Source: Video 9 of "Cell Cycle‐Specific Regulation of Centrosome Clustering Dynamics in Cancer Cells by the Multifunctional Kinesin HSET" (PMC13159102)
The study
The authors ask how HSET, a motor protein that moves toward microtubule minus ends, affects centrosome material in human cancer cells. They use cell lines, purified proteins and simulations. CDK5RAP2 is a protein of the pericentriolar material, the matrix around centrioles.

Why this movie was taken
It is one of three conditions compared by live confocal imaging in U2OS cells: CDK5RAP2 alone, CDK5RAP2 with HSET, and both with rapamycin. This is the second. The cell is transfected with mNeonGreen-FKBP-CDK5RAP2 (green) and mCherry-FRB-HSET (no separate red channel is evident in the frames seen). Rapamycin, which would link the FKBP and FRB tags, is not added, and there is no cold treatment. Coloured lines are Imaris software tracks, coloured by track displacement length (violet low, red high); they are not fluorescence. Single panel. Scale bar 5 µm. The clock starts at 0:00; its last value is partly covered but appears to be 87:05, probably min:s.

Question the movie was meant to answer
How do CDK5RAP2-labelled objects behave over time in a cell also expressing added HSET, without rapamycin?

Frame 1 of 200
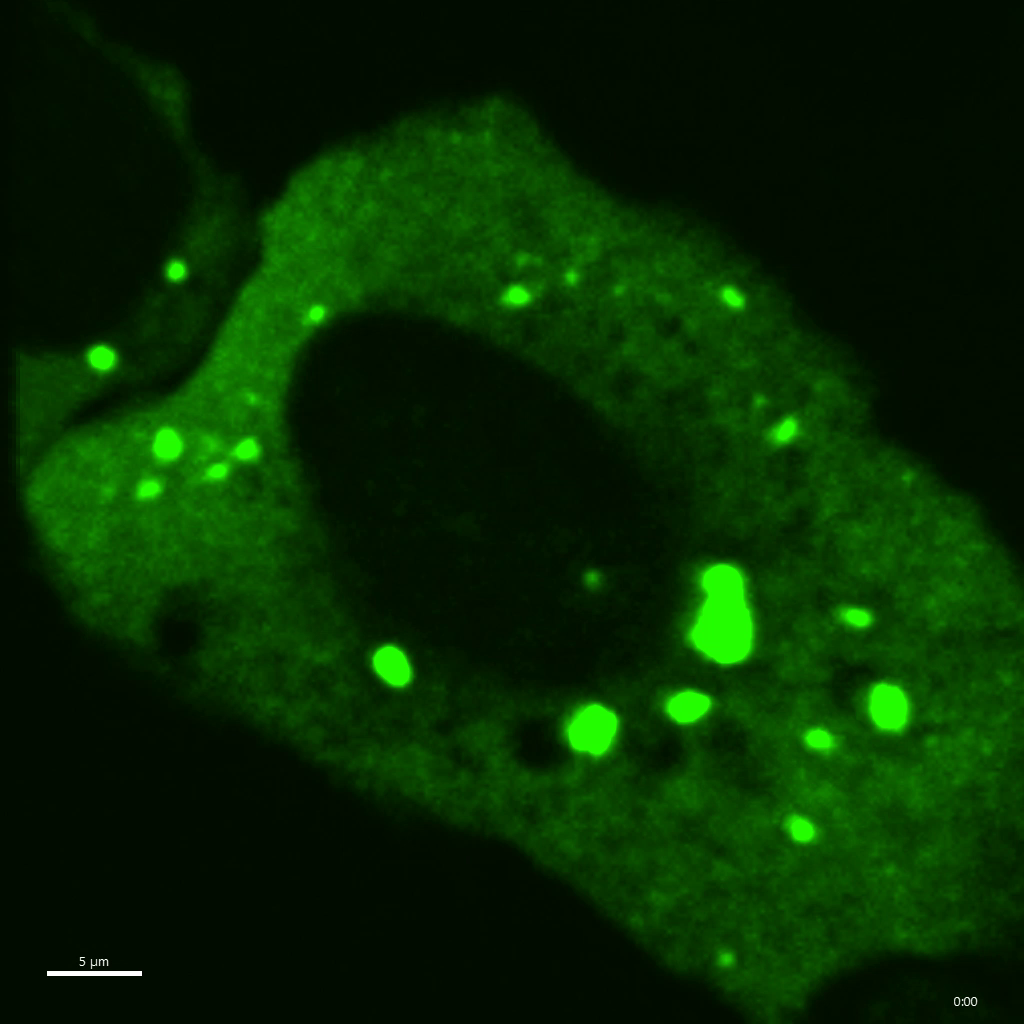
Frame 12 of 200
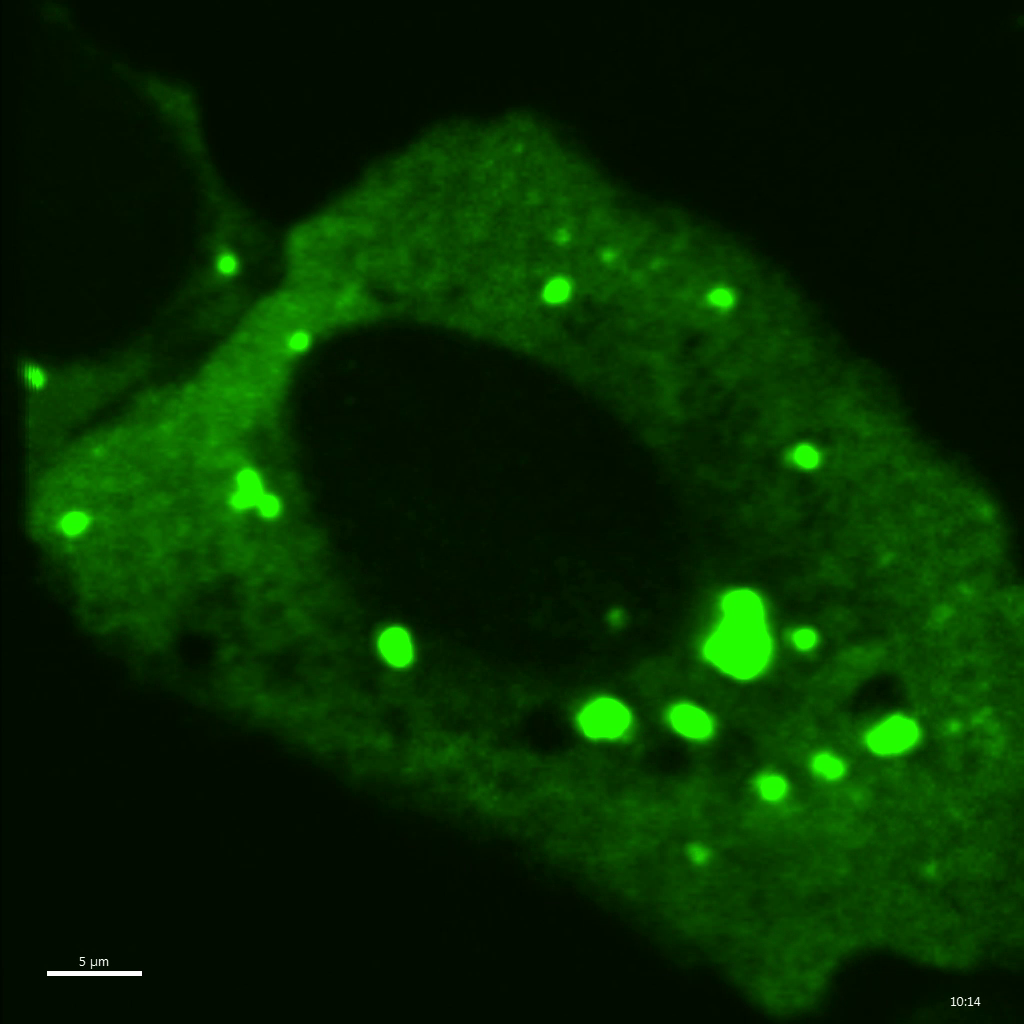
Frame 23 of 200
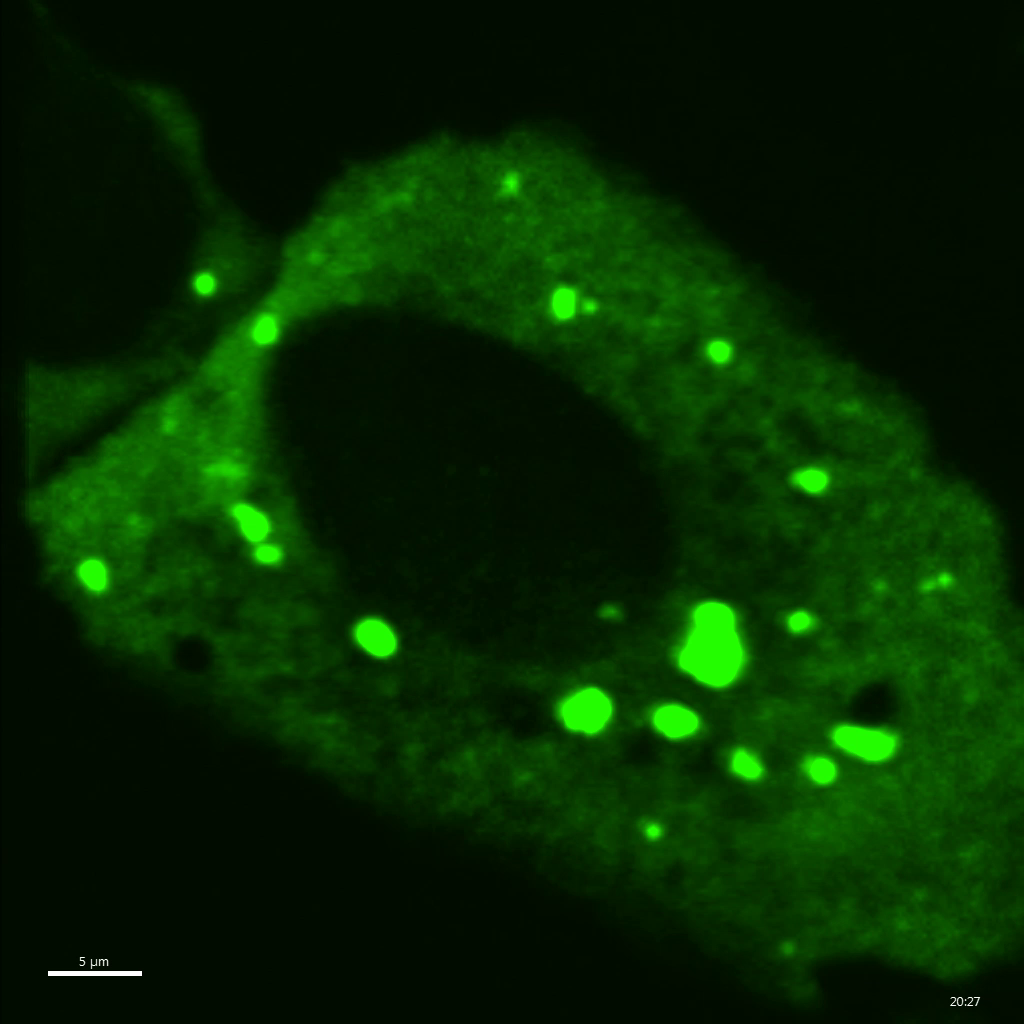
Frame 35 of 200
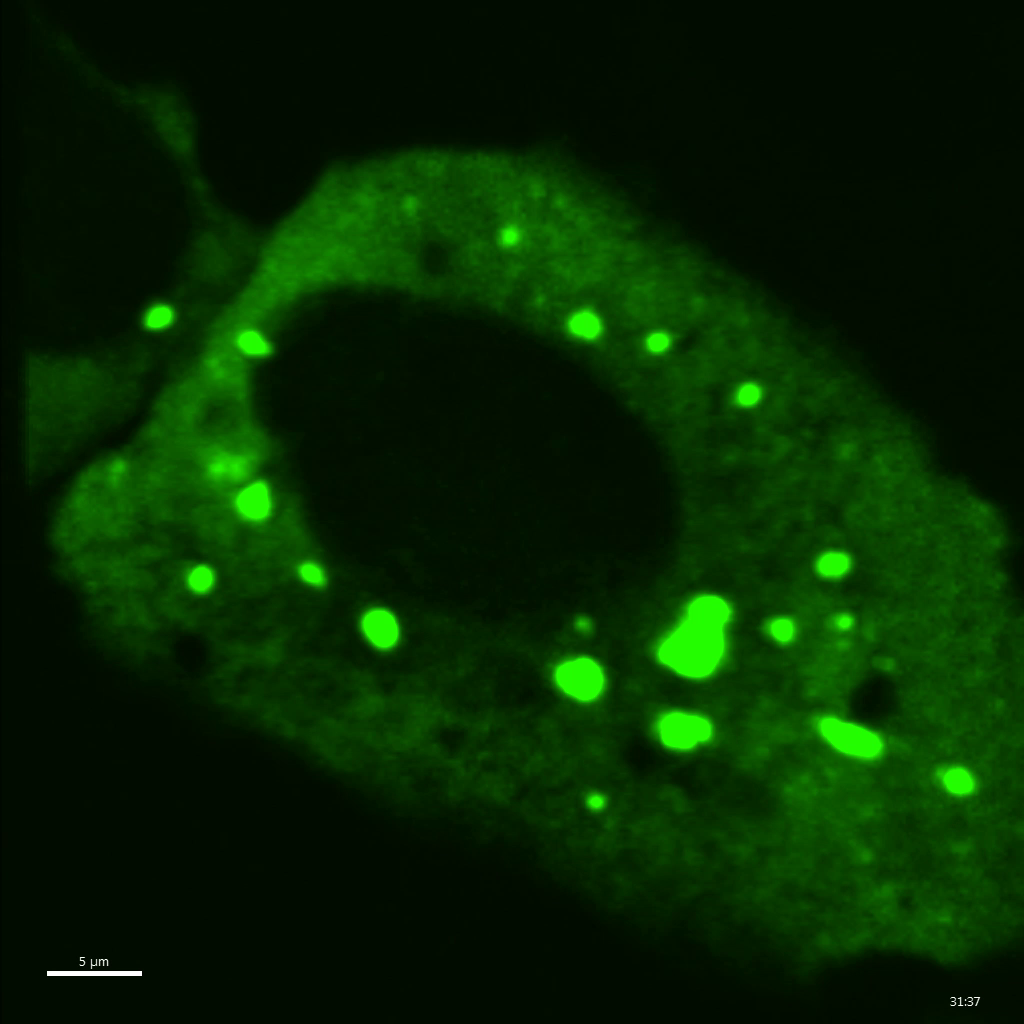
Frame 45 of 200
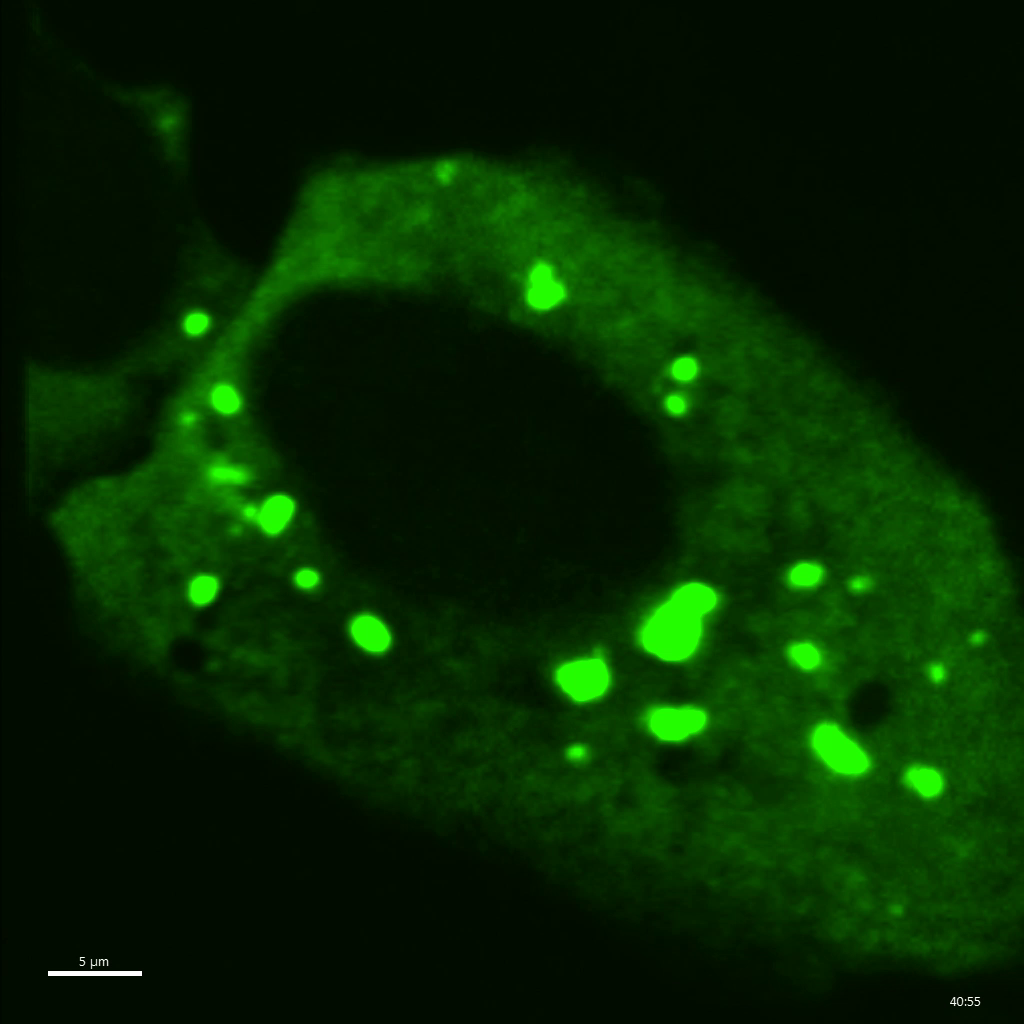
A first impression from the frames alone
A dim CDK5RAP2 focus leaves the nuclear shadow, docks on one large body, then seems to pass to the mass. The notes do not describe this object. In frames 1-35 a faint focus lies within the dark nuclear area, about 8 µm from the mass's left neighbour at first and about 3 µm by frame 35, with both objects shifting toward each other. At frame 40 it sits beside that neighbour and at 45-55 it is a nub on it. At 57-63 it lies between the neighbour and the mass, and at 67-74 it is a nub on the mass's flank, where the lower body also presses. It is no longer resolved by frame 80. If this is one object, it is a satellite handed from one assembly to another. That would show that bound material can detach and be recaptured by a larger body. The early position could mean a body above or below the nucleus, one in an envelope fold, or (less likely) a nuclear focus. HSET can enter interphase nuclei, so a nuclear focus is worth excluding. Identity across the gaps is inferred.

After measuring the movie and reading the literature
Small centrosome-protein dot switches between two larger clumps
In one cell, one small dot of the centrosome protein CDK5RAP2, first seen against the dark edge of the nucleus, sat beside one large clump for about a quarter of an hour and then moved to the side of a neighbouring clump.

A cell with many CDK5RAP2 assemblies might grow them by swallowing small foci, or let small foci come and go. The first reader saw a dim dot leave the nuclear shadow, dock on one large body and pass to another, but could not link the stages.

What could not be tested comes first: there are no z-planes, HSET channel, envelope marker or photo-marking here. Attachment, depth and cause are therefore inferred.

What is seen is 1 focus in 1 cell. At about 56 s intervals it is followed from frame 1 to 68, and by eye through a tracker failure at 69-70. It is about 0.76 µm wide and far above noise. In frames 44-58 it sits 0.37-0.50 µm from the neighbour's edge; at 59-61 it lies between the bodies; by 67 it is 0.4 µm from the mass and 2.4 µm from the neighbour. The nub is about twice as bright as the rest of the ring, so it is not halo. Beside the neighbour it moves with it (r=0.87) and not with the mass (r=-0.34).

The second docking is weaker. Co-movement with the mass (r=0.55, 7 frames) barely exceeds the 0.33 seen long before contact and the 0.44 between the two bodies, and the distance wavers. After about frame 80 the dot is unresolved; merging is inferred.

The nuclear start is probably ordinary: background there is already above nuclear level and rises outward, as where a nucleus tapers, and foci lie over the nucleus in the rapamycin movie. A nuclear origin is not excluded.

A second dot in the same cell touches two bodies in turn and leaves. In the one control movie scored, one pair touches and parts, but no full hand-off was seen. Splits were commoner with HSET, yet that count depends on threshold and on one cell per condition; I draw no HSET conclusion.

The plainest explanation is reversible contact between foci that fuse poorly. About 7% recovery after bleaching and solid-like interphase CEP215/CDK5RAP2 fit; light-induced CEP215 clusters that do fuse do not. Material leaving a large body is not shown.

The source reports clustering and splitting in general, not this event; Figure 6B gives 10-min stills, and the drawn track jumps off the dot. The nearest paper opened, PMC9307276, saw CDK5RAP2 clusters meet without coalescing into one. What is left is one followed example. A fast z-stack with one photoactivated focus, scored blind in many cells with and without HSET, would decide.

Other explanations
1. Different objects at the three stages (about 0.1). For: automatic track lost at 69-70, dip at 39-40. Against: seen in every unique frame 34-68, no second candidate in the window.
2. Halo or out-of-focus edge of the large bodies (about 0.02). Against: 0.76 µm spot already present 4-7 µm from either body; nub sector far above the rest of the ring.
3. Overlap or closeness in z without contact (about 0.25 for the neighbour, 0.45 for the mass). For: 2D view; weak co-movement and unsteady distance at the mass. Against: about 13 min at 0.37-0.50 µm with steps matching the neighbour's.
4. Intranuclear focus leaving the nucleus (0.05-0.1). For: dark surroundings in frames 1-12; HSET is mostly nuclear. Against: local background already above nuclear level and a sloped edge, foci over the nucleus in the rapamycin movie, no nuclear CDK5RAP2 foci evident in the DAPI images of Fig. 5B, and it would need an envelope crossing (inference).
5. HSET-driven hand-off (about 0.15, untested). For: splits 48 against 5, or 0.026 against 0.006 per object-frame. Against: one cell each; main-movie splits run 98/48/17 with threshold; crowding and brightness differ; many counts come from a crowded left region; contact and release also occur without added HSET.

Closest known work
Nearest: PMC9307276 (opened at passages). Same: GFP-CDK5RAP2 clusters in interphase cells moved along microtubules, 'encountered each other' in random directions and did not coalesce into a single structure. Differs: centriole-less RPE1, no overexpressed HSET, no single focus followed from one body to another in the passages read. What is left as new is only that followed example.
PMC13159102 (source; opened). Same: CDK5RAP2 foci clustering, splitting, low exchange. Differs: no description of one focus switching bodies.
PMC12273628 (opened at passages). Same: purified CDK5RAP2 scaffolds with HSET cluster, complete motor-driven fusion not seen. Differs: in vitro; bridges stable, no release.
PMC12148038 (opened at passages). Same: CEP215/CDK5RAP2 solid-like in interphase centrosomes. Differs, and partly against poor fusion: its light-induced clusters fuse and relax.
PMC6627235 (centriolar satellites; search listing only, not opened).

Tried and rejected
Nuclear depth by half-level mask: +4.5 to -0.7 µm between frames 1 and 20, but the mask shrank too (336 to 306 µm², 277 by frame 26), so not used.
Tracker at 69-70 and weak nub at 76-79: not relied on.
Split/merge counter as evidence for an HSET effect: rejected, threshold-dependent and one cell per condition. The HSET part of the earlier novel reading is dropped.
Attraction before contact: step correlation in frames 24-36 is -0.09, no coupling.
Co-movement with the mass as proof of docking: downgraded, since r=0.55 is little above the 0.33 seen before contact and the 0.44 between the two bodies.

